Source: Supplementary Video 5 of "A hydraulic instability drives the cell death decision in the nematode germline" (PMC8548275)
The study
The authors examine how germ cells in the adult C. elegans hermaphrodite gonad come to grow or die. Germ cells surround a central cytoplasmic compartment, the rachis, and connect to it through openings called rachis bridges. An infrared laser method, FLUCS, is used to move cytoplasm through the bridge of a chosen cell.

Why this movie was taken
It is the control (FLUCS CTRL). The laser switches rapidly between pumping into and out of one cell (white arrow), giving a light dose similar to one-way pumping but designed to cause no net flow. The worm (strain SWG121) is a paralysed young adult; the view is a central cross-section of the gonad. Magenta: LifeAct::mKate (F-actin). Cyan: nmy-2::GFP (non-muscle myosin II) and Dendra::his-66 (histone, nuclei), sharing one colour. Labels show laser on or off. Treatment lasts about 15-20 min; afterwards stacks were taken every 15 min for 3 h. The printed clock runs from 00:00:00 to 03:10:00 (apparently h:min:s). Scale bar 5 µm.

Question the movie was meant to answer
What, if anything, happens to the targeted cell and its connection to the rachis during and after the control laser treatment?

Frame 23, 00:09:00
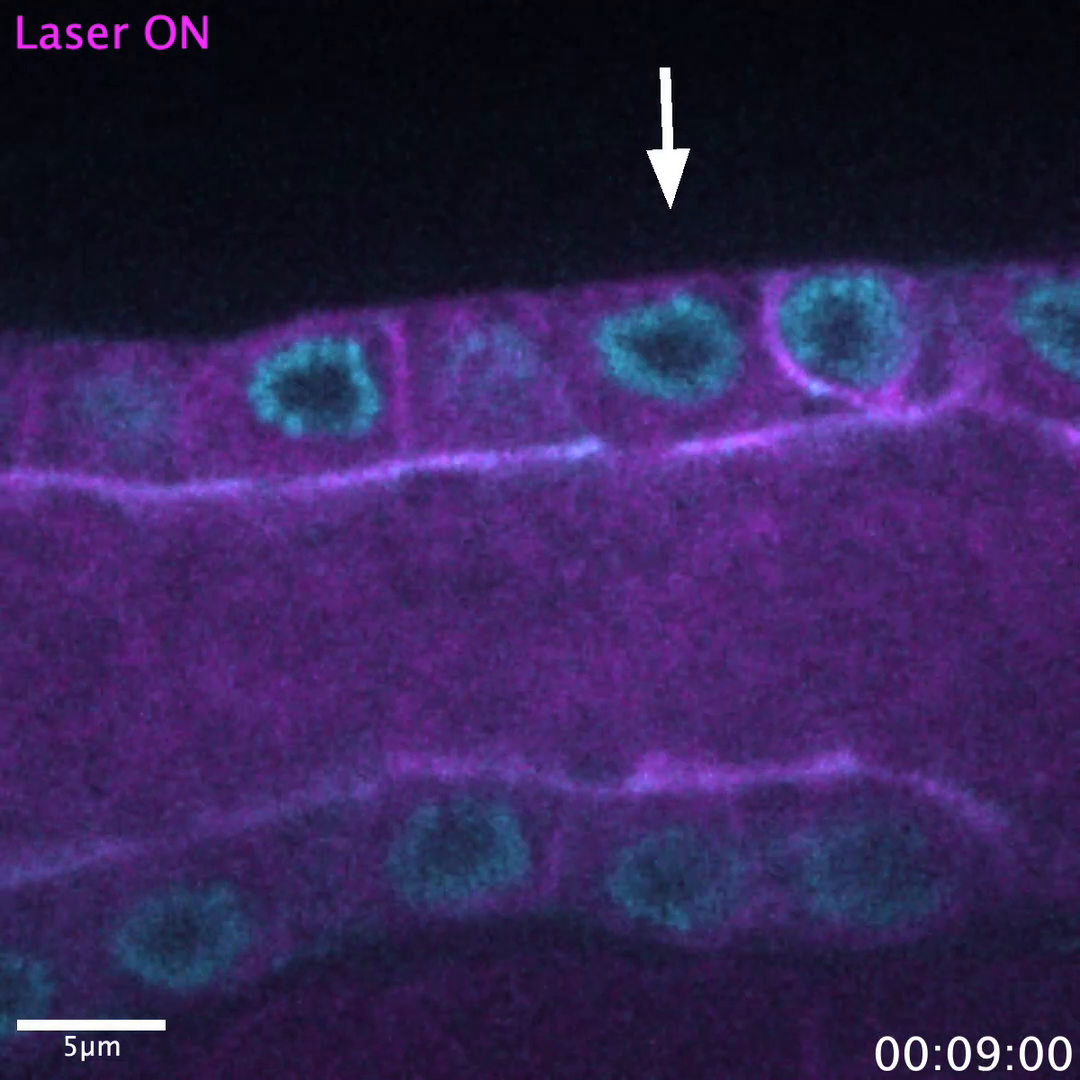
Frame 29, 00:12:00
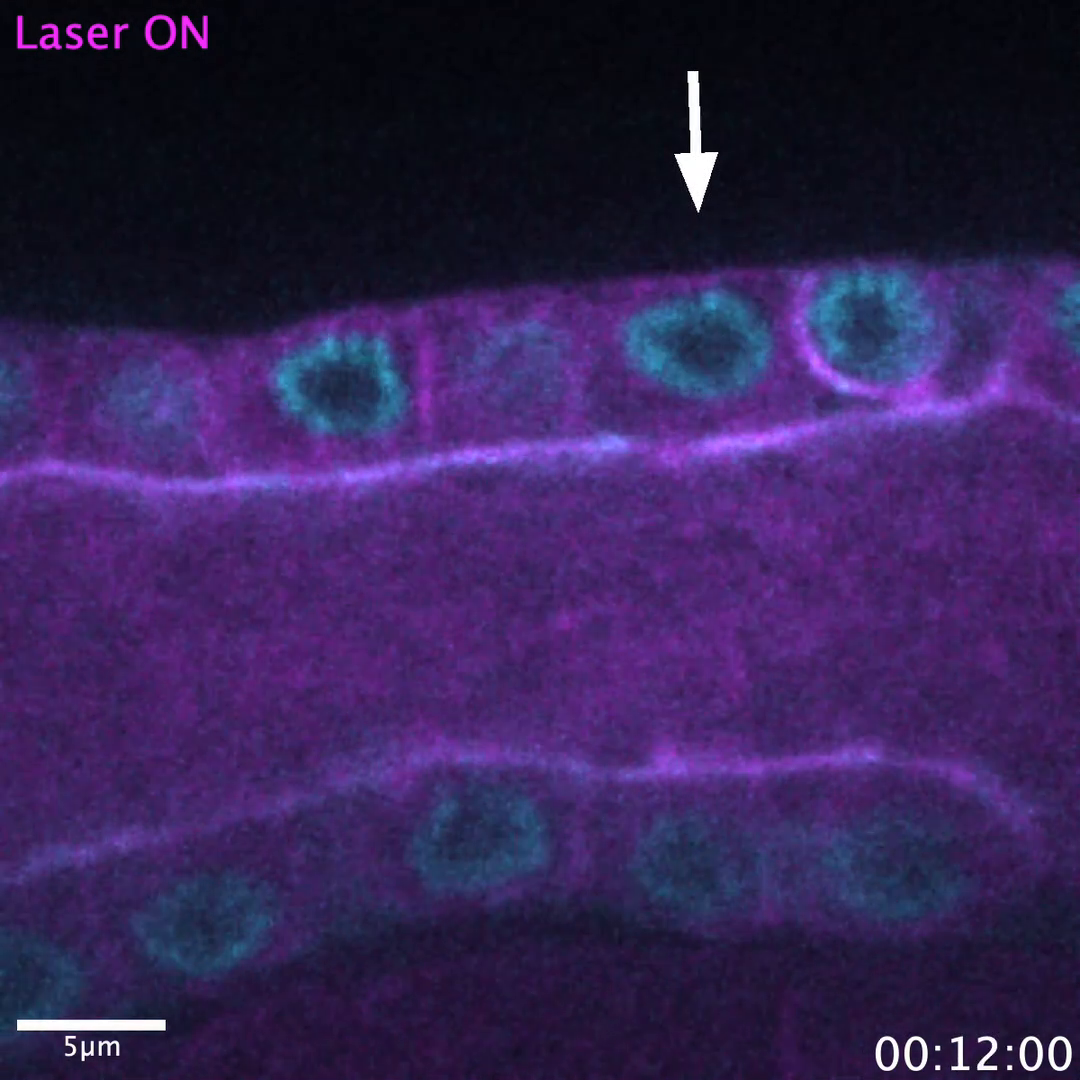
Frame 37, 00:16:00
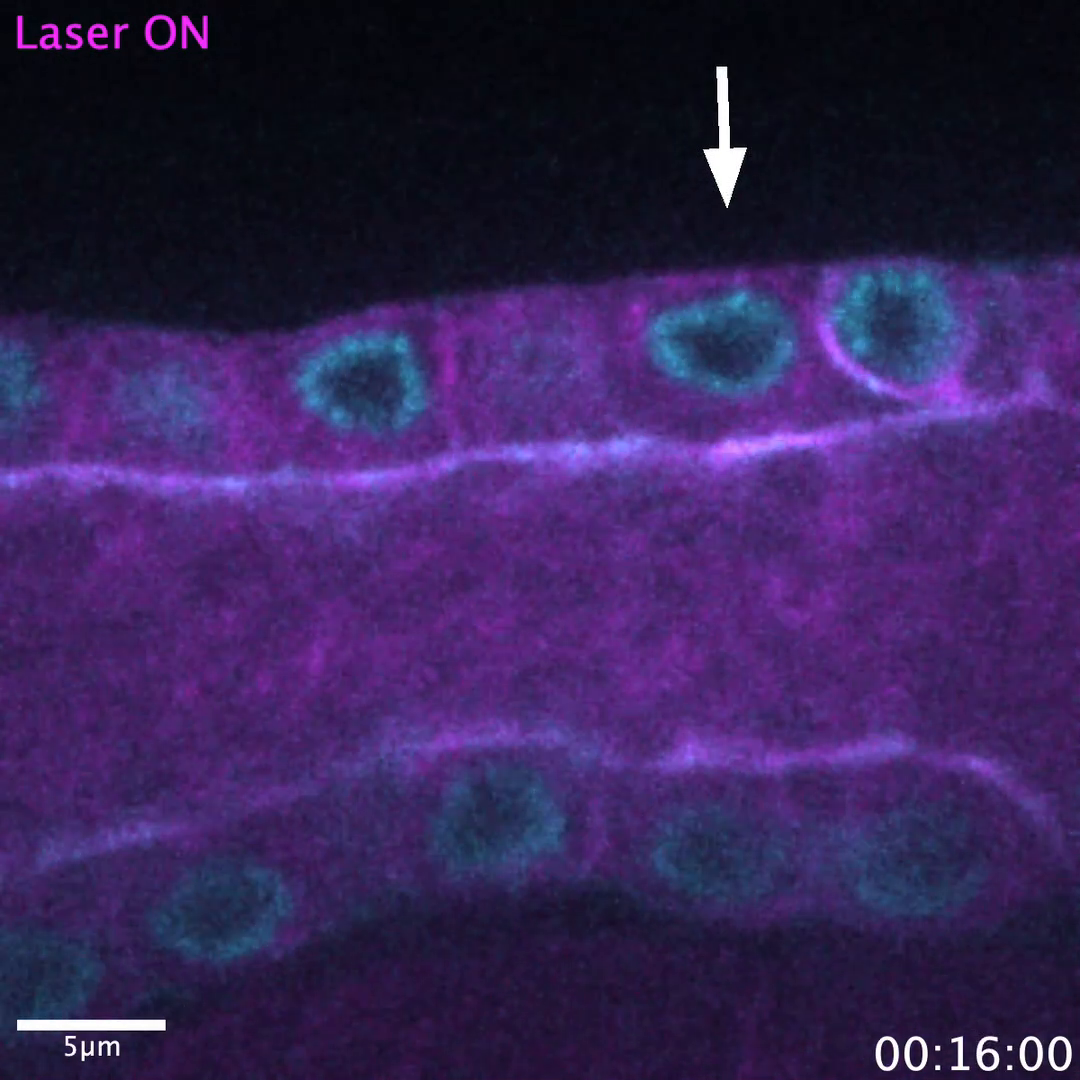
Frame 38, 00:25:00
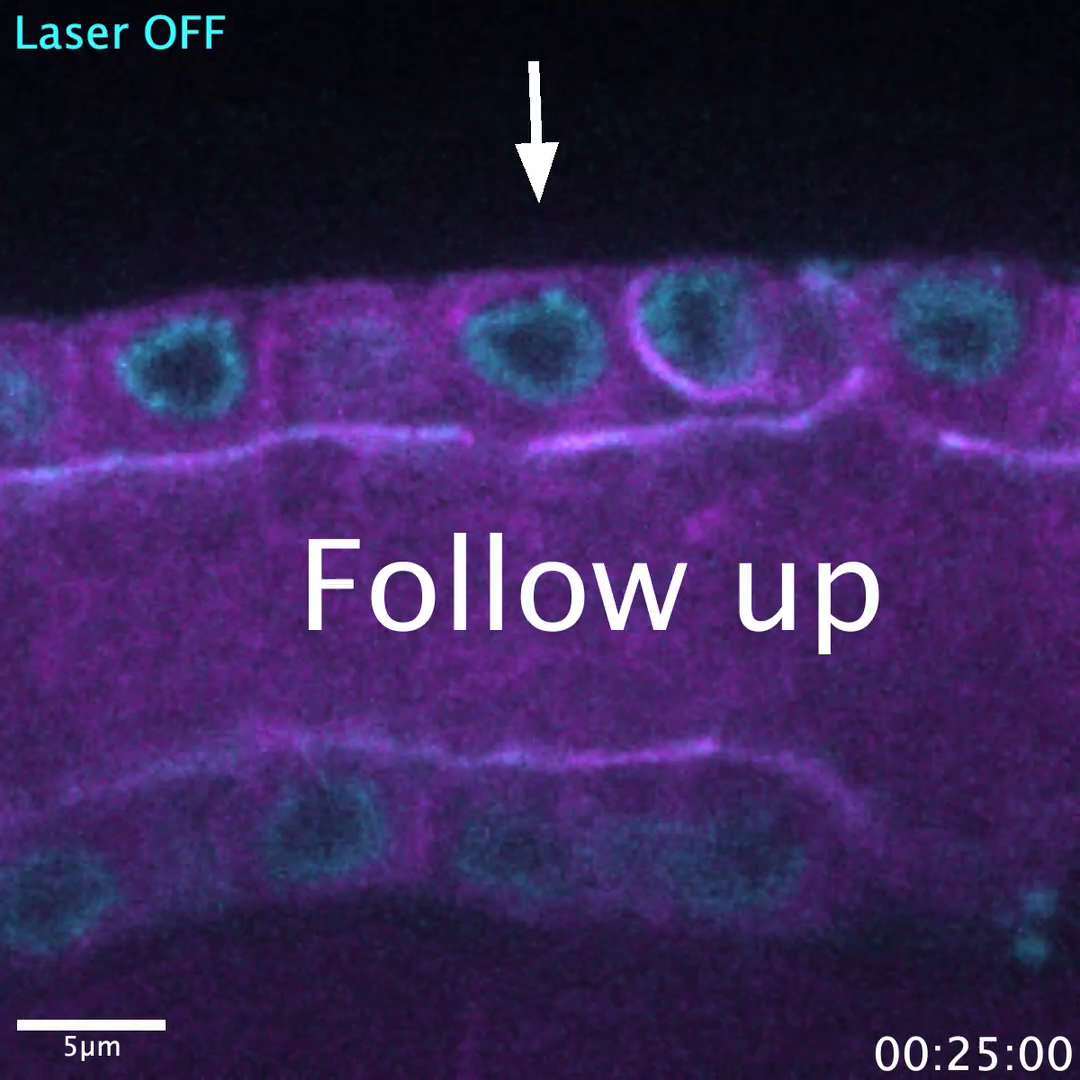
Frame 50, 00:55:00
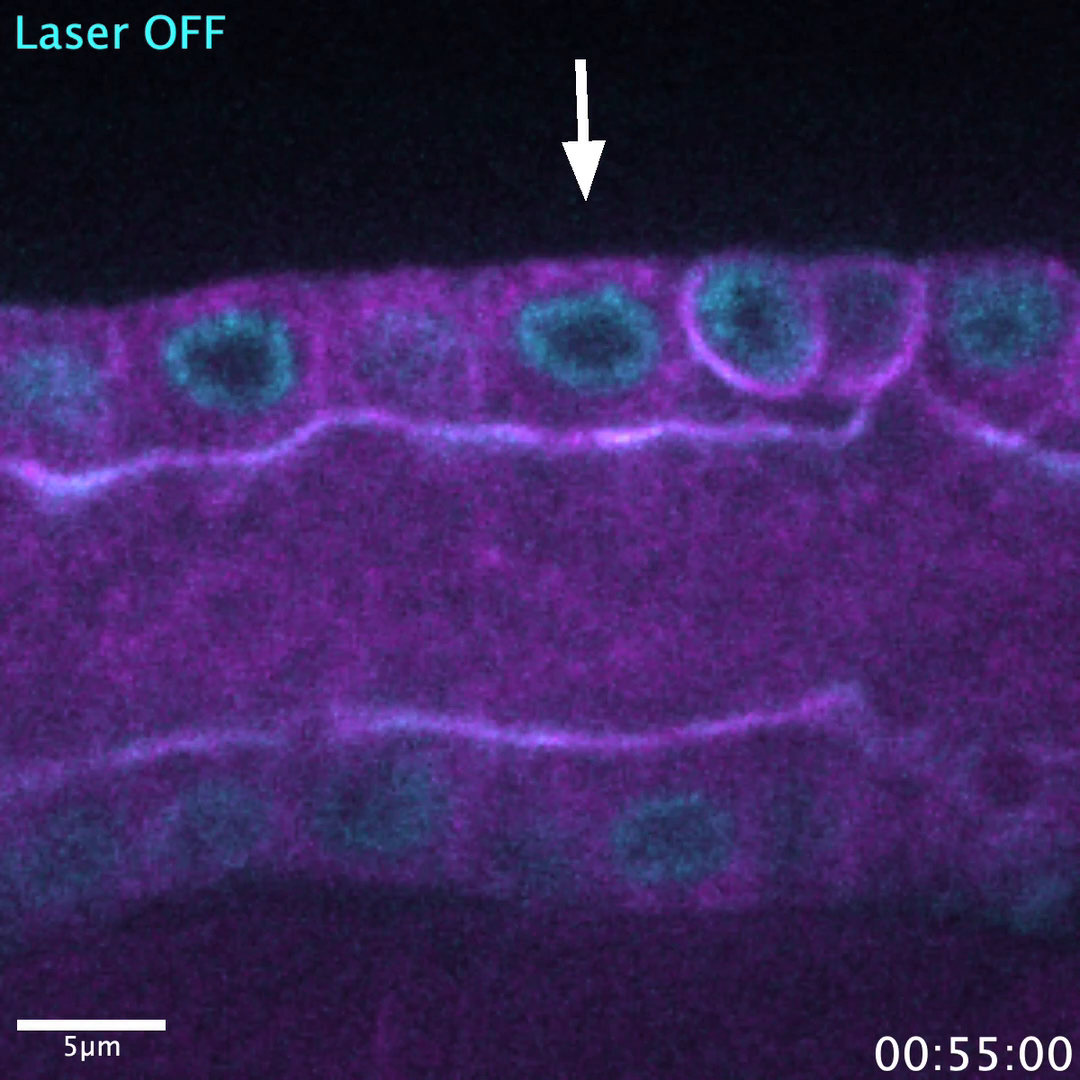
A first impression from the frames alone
The enclosed cell is cut off above the lining, leaving a nucleus-free compartment at its base. Seen: the cup and the rachis lining are two distinct actomyosin layers. Small dark spaces appear between them by 9-12 min, a continuous strip by 00:25-00:55, and by 02:25-03:10 a small compartment without histone, bounded by the cup above, the targeted cell's wall on one side, the lining below and an oblique wall on the other. Inference: closure here may not be simple narrowing of the rachis bridge in the lining. The nucleus-bearing part may be pinched off deeper in the cell, leaving an anucleate stalk or residual cytoplast. Alternatives are a fluid-filled gap as the cell rounds up, a vacuole, or an adjacent cell's cytoplasm spreading beneath it. The low signal favours fluid or a vacuole at 01:10, but the later walled shape looks more cell-like.

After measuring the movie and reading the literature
Dying germ cells sit away from gonad core
As a worm germ cell rounds up to die, its contractile cup draws away from the lining of the shared core and cytoplasm without a visible nucleus lies beneath it; unlasered rounded cells look similar, and whether that cytoplasm was pinched off from the dying cell or belongs to its surroundings cannot be told from one plane.

Two things count against a firm answer. Who owns the cytoplasm beneath the dying cell needs a membrane marker and a stack, and neither exists here. And my test for an early wall failed its control: the targeted cell's ordinary left wall is no clearer at 00:40-00:55 (prominence 29-32) than a feature at the entrance to the strip (31-34). I withdraw the statement that the strip was then continuous with the targeted cell.

What is seen: beside the laser-treated cell, an untreated germ cell is already rounding at frame 1 above an actomyosin cup. Cup and lining stay near 1 µm apart during the laser treatment, then separate to 1.56 µm by 00:55 and 2.86 µm by 02:55, in both channels. A nucleus-free pocket is bounded in this plane at 02:25-02:55, with one weak side. The space is not new at 9-12 min; a wedge exists at frame 1. Dark blobs at 01:10 and 01:40 have half the rachis signal, the later pocket 0.71-0.87 in red and 0.82-0.92 in green, so one object cannot be followed across 15-min gaps.

Elsewhere, the one-way pumping movie shows cap and lining clearly separate from 01:15, by 1.2-1.9 µm, though weaker red sub-peaks lie below the cap earlier. Video 4, made without FLUCS, shows two closed cells against the gonad surface, about 2.5-6.6 µm above an unbroken lining, with granular cytoplasm and no visible nucleus beneath. So a rounded cell lies above a separate lining in 4 of 4 examined, chosen because they were visible, while a walled pocket appears in 1 of 4. The laser is not required.

The paper's Fig. 3c, in what looks like another view of the same cells, shows a broken lining and a faint septum below the cup. This suggests that the outline depends on where the cell is cut, but it is not a stack.

The best reading (0.62) is ordinary: a dying cell shrinks and comes to lie outward, over adjacent germ-cell or rachis cytoplasm. Its death and the ownership of the cytoplasm are inferred. Pinching off of an anucleate stalk (0.17) is not shown and not excluded, because the cup predates the movie.

The source describes closure, rounding and extrusion, but the text and figures I opened do not discuss the level of closure or the pocket. The nearest paper opened, PMC6053125, establishes shrinkage by expelled cytoplasm followed by ring closure. What remains is a small detail: how far the closed cell stands from the lining, and what fills the gap.

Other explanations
1. Anucleate stalk or cytoplast left by closure deeper in the dying cell (reader's reading): about 0.17. For: bounded outline, cytoplasm-like signal, closed cells standing 2.5-6.6 µm above the lining in Video 4. Against: weak pocket edge on the right at 01:10-02:10; no walled pocket in 0 of 2 other movies; no constriction between a nuclear part and a stalk seen, though the cup predates frame 1 so it could have been missed.
2. Fluid gap or vacuole: about 0.12 for the late pocket; plausible for the dark blobs at 01:10 and 01:40. Against: late signal near rachis in both colours, though out-of-focus light could raise it.
3. Sheath-cell arm beneath the cell: about 0.06. LifeAct is mex-5 driven and NMY-2 tagged in the genome, so sheath should be green-rich and red-poor; the pocket is not (0.82-0.92 green). The bright patch beside the cup (2.7-2.9 green) also has red 0.94-1.1, so this colour test has no clean positive control.
4. Pure artefact: about 0.03. Both channels show both layers.

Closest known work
Nearest opened: PMC6053125 (Raiders et al. 2018; checks, in part). Dying germ cells expel cytoplasm through the open ring channel, shrink in minutes, then close; peripheral F-actin rises 1.4-fold; sheath cells wrap them. Same: small round actin-rich cells leaving the core. Left as new: the distance between closed cell and lining, and the occasional walled nucleus-free pocket (1 of 4 cells here), which the passages read do not describe.
PMC11376560 (2024; opened in part): apical NMY-2 rings fully constrict 30-45 min before corpse formation. Places closure at the apical bridge; no residue mentioned in the passages read.
PMC8548275 (source, opened): closure, rounding, extrusion.
PMC9536838 (abstract only): primordial germ cells shed lobes cannibalised by neighbours; analogy only.
PMC6056237 (abstract only): bridge closure in oocytes.

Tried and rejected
Early-wall test: horizontal profiles seemed to show no wall before 01:25; the control on a normal wall showed the test cannot see walls reliably then, so the claim is withdrawn except weakly at 01:10. Least-cost path test leaked over the cell top at 00:25-01:10 and is not used. Fluid and sheath readings tested by colour ratios, limited by blur. Video 6 cap-lining distance: first threshold missed peaks, repeated. Automatic column peaks in Video 4 drift with the tissue, so only frame 44 columns checked against the picture are quoted. Checked repeats and saturation. Searches for residual cytoplasts found none in titles or abstracts. Ownership of the pocket cannot be tested in single-plane data.

